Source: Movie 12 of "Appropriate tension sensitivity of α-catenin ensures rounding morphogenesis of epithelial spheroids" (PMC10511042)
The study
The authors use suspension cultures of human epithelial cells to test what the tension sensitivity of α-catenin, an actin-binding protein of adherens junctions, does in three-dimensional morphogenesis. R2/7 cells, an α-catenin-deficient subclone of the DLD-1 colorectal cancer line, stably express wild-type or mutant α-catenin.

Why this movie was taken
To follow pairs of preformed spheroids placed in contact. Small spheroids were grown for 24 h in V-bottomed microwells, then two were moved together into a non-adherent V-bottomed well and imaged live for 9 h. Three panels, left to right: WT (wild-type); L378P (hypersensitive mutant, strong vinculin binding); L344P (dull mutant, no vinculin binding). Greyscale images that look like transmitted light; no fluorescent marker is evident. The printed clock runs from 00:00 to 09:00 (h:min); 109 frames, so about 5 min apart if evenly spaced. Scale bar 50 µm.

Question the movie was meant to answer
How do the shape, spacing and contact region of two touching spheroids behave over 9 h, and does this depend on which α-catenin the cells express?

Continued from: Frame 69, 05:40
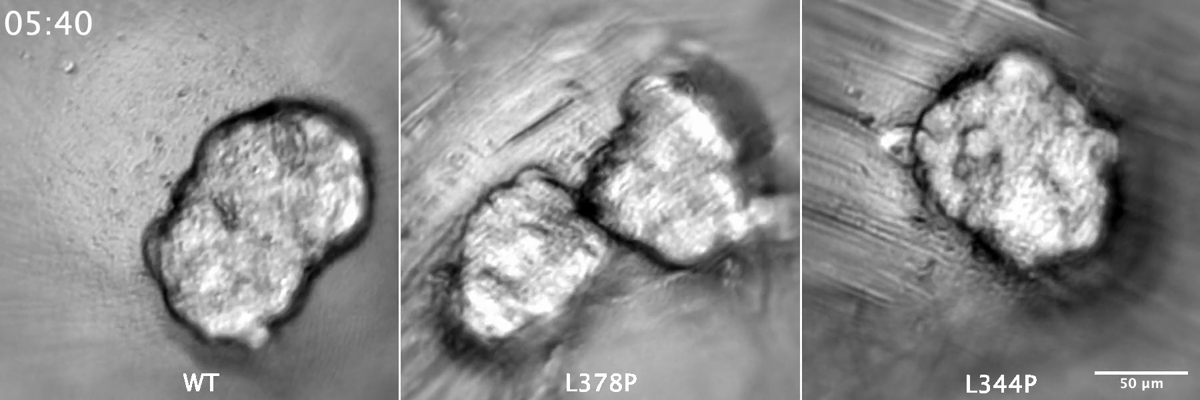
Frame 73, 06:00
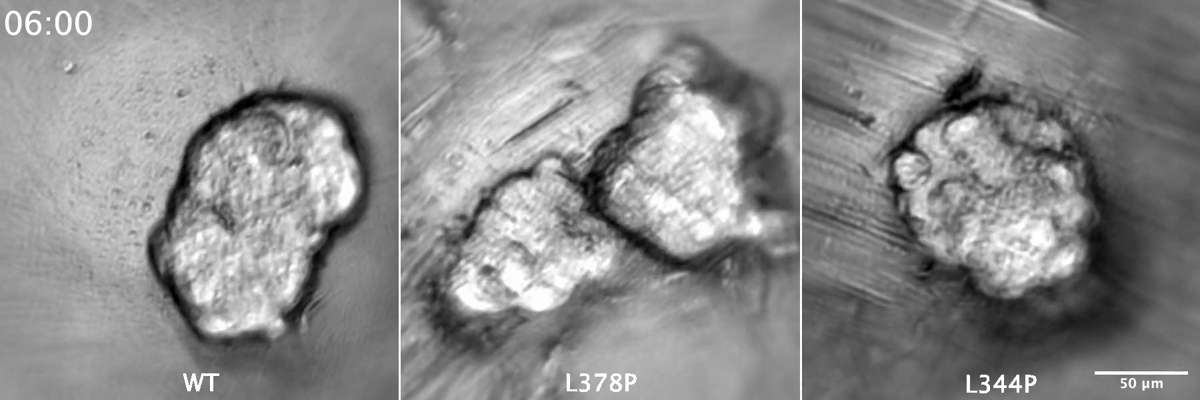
The L344P aggregate is rolling as one body, and its surface cells ride along without flattening. Its top cell sinks out of profile by 05:55, while a rounded cell on one flank moves inward from the rim from 05:45 to 05:55. By 06:00 another sits just inside the opposite margin with a nearly complete outline, probably the one that had protruded there. It has therefore turned into view rather than been incorporated. The bulk coheres well enough to turn together, while poorly compacted surface cells fit absent vinculin reinforcement. A dark groove under the upper rim could be a residual boundary or just a gap between lobes, so complete coalescence remains unproven.

The WT pair turns slightly and keeps its thick waist. The former polar cell's bulge stays low, supporting its reattachment. The dark patch persists, either a last gap or debris lying on the surface, so it does not show whether sealing has progressed.

The L378P left body lengthens and grows lumpier from 05:50, again probably by tilting, while the dark margin still separates the two bodies.

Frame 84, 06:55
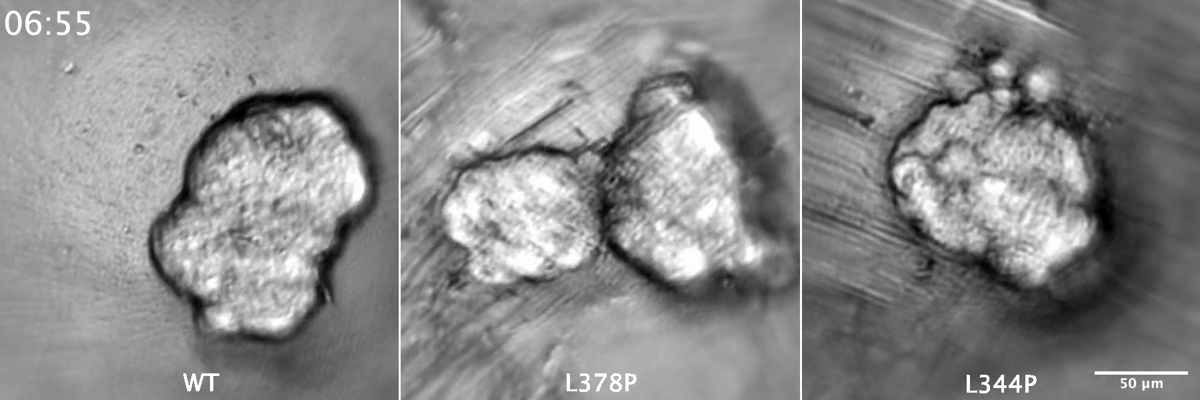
The L344P aggregate is losing hold of some surface cells while its bulk stays together. A lumpy cluster at its upper rim, distinct from about 06:10, rises step by step into several rounded cells lying mostly outside the margin by 06:55. This stepwise emergence suggests weak peripheral adhesion without vinculin reinforcement, or extrusion of unhealthy cells, though turning may help expose them. The cells remain beside the mass, so shedding is unproven. Creases across the body still leave full coalescence open.

In WT, the dark patch gives way to a faint arc around 06:30 and then to a small streaked patch on the lower body by 06:55. That patch moves with the surface, so it is more likely debris than a closing gap. The reattached polar cell's bulge stands out again around 06:10–06:25, then blends into a broader lobe, and a new notch makes the lower body look lobed after 06:45 as the pair turns.

The L378P left body swings gradually around its contact and rounds up. From about 06:35 it lies along its partner's face over roughly 45 µm, with only its lower end curving away by 06:55. The dark margin persists, so apposition has again not become merging.

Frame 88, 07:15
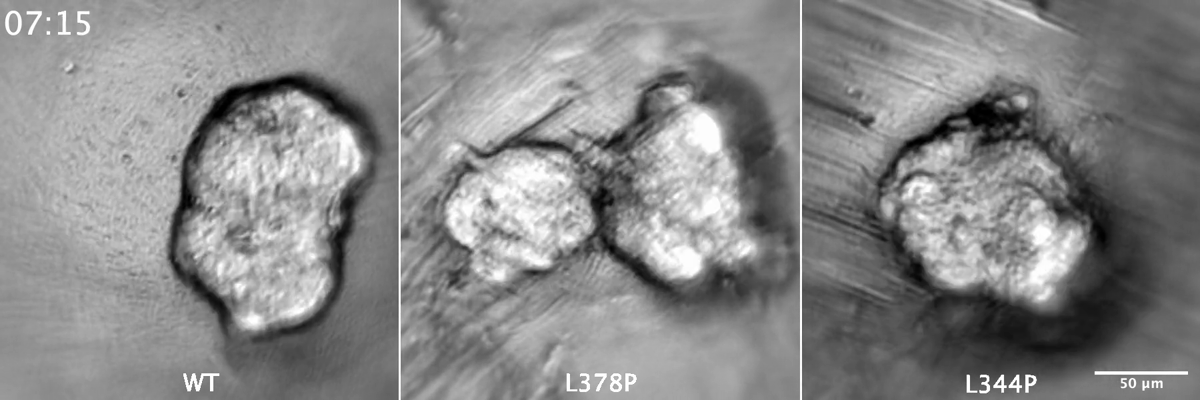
The L344P aggregate keeps its loose cell cluster rather than shedding it. The rounded cells outside its upper rim are joined from 07:00 by a dark clump, which lies low against the margin by 07:15 with only small bright remnants. That last change comes in one step as the whole aggregate shifts and turns, so tilting explains it better than dying cells compacting. Stacked lobes appear on its flank around 07:05–07:10, then a curved border shows on the lower body, so the mass coheres overall with poorly smoothed cell groups and unproven coalescence.

The WT pair turns steadily as one tissue. Its lower body loses the notch seen at 06:55, leaving a smoother oval with shallow dips at the waist; the lobing was therefore probably an oblique view, although cortical tension may also be smoothing the margin. No clear seam returns, supporting closure.

The L378P left body becomes rounder, and pale, thin material now fills the upper end of the cleft between the bodies. It may be a few cells starting to bridge them, but a dark margin still separates the rest of the contact: two cohesive bodies remain attached without merging.

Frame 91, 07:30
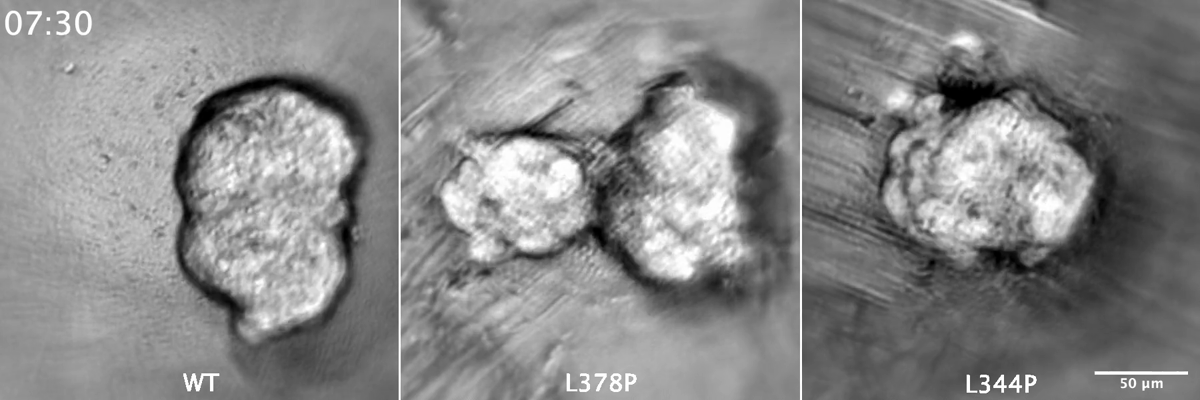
The L344P aggregate rocks and rolls as one cohesive body, carrying its loose cells with it. It swings back between 07:15 and 07:20, when the curved border on the lower body vanishes, too fast for the cells to have sealed it. The peripheral clump again stands well beyond the upper rim, with a bright, rounded part above its dark base, confirming that tilt or focus caused much of the darkening. By 07:30 rounded cells line the neighbouring flank, set off by a crease, consistent with poor compaction without vinculin reinforcement.

The WT pair turns slightly without bending. Opposed notches at its waist become clearer, and a faint darker band spans them by 07:30, so the closure I favoured at 07:15 may be incomplete.

The L378P left body shortens and looks lumpier mainly after 07:25, probably by tilting. By 07:25–07:30 a thin outline runs from its upper side to its partner, so a slender bridge probably spans the upper cleft. The dark margin persists beneath it, so attachment may be broadening without merging.

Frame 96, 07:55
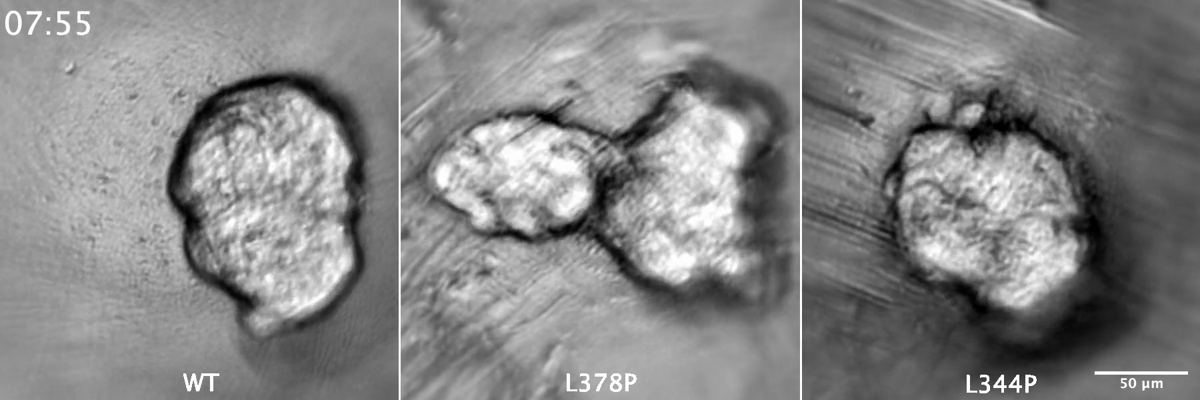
The L344P aggregate is exposing lobes rather than rounding further. It turns between 07:30 and 07:35, hiding most of the rounded flank cells. A notch then deepens stepwise in its upper rim beneath the dark clump, and another opens on the opposite flank by 07:40–07:45 as a lower lobe becomes distinct. By 07:55 creases run inward from both flanks, perhaps tracing the old interface between the spheroids. The cells cohere, but without vinculin reinforcement these groups may be poorly compacted together; continued turning could also bring existing grooves into profile. Two rounded cells remain beside the upper notch, still not flattened.

The WT pair becomes a shorter, fuller oval. The darker band across its waist persists until 07:45, then breaks up as the flank notches shallow. Cadherin junction growth and cortical tension would both do this, but earlier dips returned with turning, so closure remains provisional.

The L378P left body elongates and tapers mainly after 07:50, fast enough to favour tilting. The outline over the upper cleft becomes a smooth curve joining the two bodies, which suggests a real bridge, but a dark gap persists below it and both bodies stay distinct.

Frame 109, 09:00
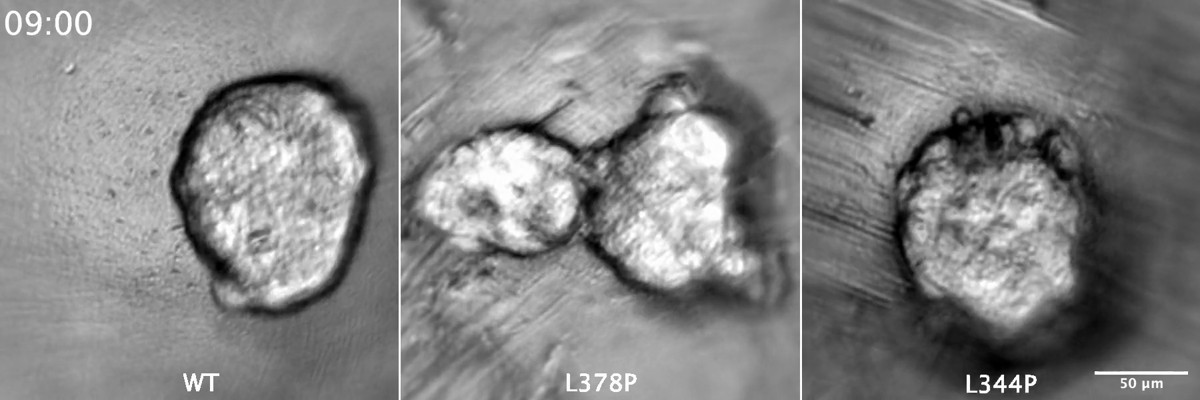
The WT pair ends as a single smooth, egg-shaped tissue. One flank's notch, still clear at 08:15, flattens by 08:40, and the other shallows gradually, with no waist seam returning. Because the body turns little, cadherin junction growth and cortical tension probably erase the cleft, making closure more convincing than before. A small knob of cells at the lower pole remains unincorporated.

The L344P notches and creases fade mainly between 08:15 and 08:40, leaving one rounded body. The dark clump moves from beyond the rim onto the upper face, so rolling contributes, but losing both notches favours coalescence. Rounded cells crowd that rim by 09:00, so vinculin binding seems dispensable for joining, while surface compaction stays poor.

The L378P pair ends as two distinct bodies joined by a neck about 40 µm wide. Its bridge stays, and the dark gap shrinks to a short central streak, so the contact has broadened, yet the pair has not shortened or rounded. Strong vinculin binding perhaps stiffens junctions and cortex and resists the rearrangement fusion needs, but junctions that work poorly would also hinder it; tension was not measured, and this is one pair per form.

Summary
Spheroid fusion depends on new cadherin junctions spreading where two aggregates touch and cells rearranging across that boundary; in other cell aggregates it is driven by tissue surface tension and resisted by tissue viscosity (PMC3563668). α-Catenin couples these junctions to actin, and tension-dependent vinculin binding probably sets how strongly they resist rearrangement. The WT spheroids begin separate, join through a wedge of cells by about 00:25, and widen it into a broad neck by 01:55. They share a thick waist by 02:20 and then turn as one tissue. The pair shortens steadily, by about a third in all, and its last flank notches flatten after 08:15, leaving a smooth egg-shaped body by 09:00. The L378P bodies roll and pivot around a mostly narrow contact until about 06:35. The contact then stays broader, and a slender bridge spans its upper cleft from about 07:25, but the bodies neither shorten nor round together. The L344P pair packs closely by 01:35–01:55 and becomes nearly round by 03:30. Grooves reappear around 07:55 and fade by 08:40, while rounded cells persist at its surface. Much of the short-term change in all three is probably passive turning.

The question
The movie answers this partly. Shape, spacing and contact clearly differ between the three pairs. WT goes from two bodies (00:00) through a broad neck (01:55) and notched waist (04:30, 06:00) to one smooth body (09:00). L378P remains two bodies in all these frames: its contact is under 20 µm at 04:10–04:55, and its neck is about 40 µm at 09:00 with a dark gap still inside. L344P becomes one compact but lumpy mass (04:30 to 09:00), although overlap in depth could hide an internal boundary. The same study's V-bottomed microwell movies agree in larger cell masses over 48 h: L344P gathers into smooth ovals in three of three wells, whereas L378P stays long and irregular, much like cells without α-catenin. The pattern suggests that L378P hinders fusion and that losing vinculin binding does not prevent it. One pair per form, uncontrolled orientation and no tension or junction marker leave the mechanism open.

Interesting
1. The L378P bodies lie closely together around 01:45–01:55 and 05:05 without merging, and again from 06:35, after which only a slender bridge forms. Boundary cells may form junctions but spread them slowly, perhaps because tension is high; but L378P also resembles cells without α-catenin in the microwells, so weak junction function is an alternative. The lack of merging is clear; the cause is a guess. Imaging labelled E-cadherin and myosin, with blebbistatin or vinculin knockdown, would test it.

2. The L344P mass holds together while rounded cells persist at its rim, so joining and surface compaction may have separate requirements. Confidence is moderate, because some cells could be dying. Confocal imaging of differently labelled partners, with a death dye, would show mixing, surface junctions and viability.

3. In WT, a protruding polar cell sinks into a low bulge between 05:10 and 05:40, though a bulge stands out there again at 06:10–06:25, whereas a granular clump carried since 00:00 stays distinct on its host until at least 04:30. Adhesion may recapture some loose cells but not others. Confidence is low because of turning; 3D tracking of sparsely labelled cells with E-cadherin blockade would test this.

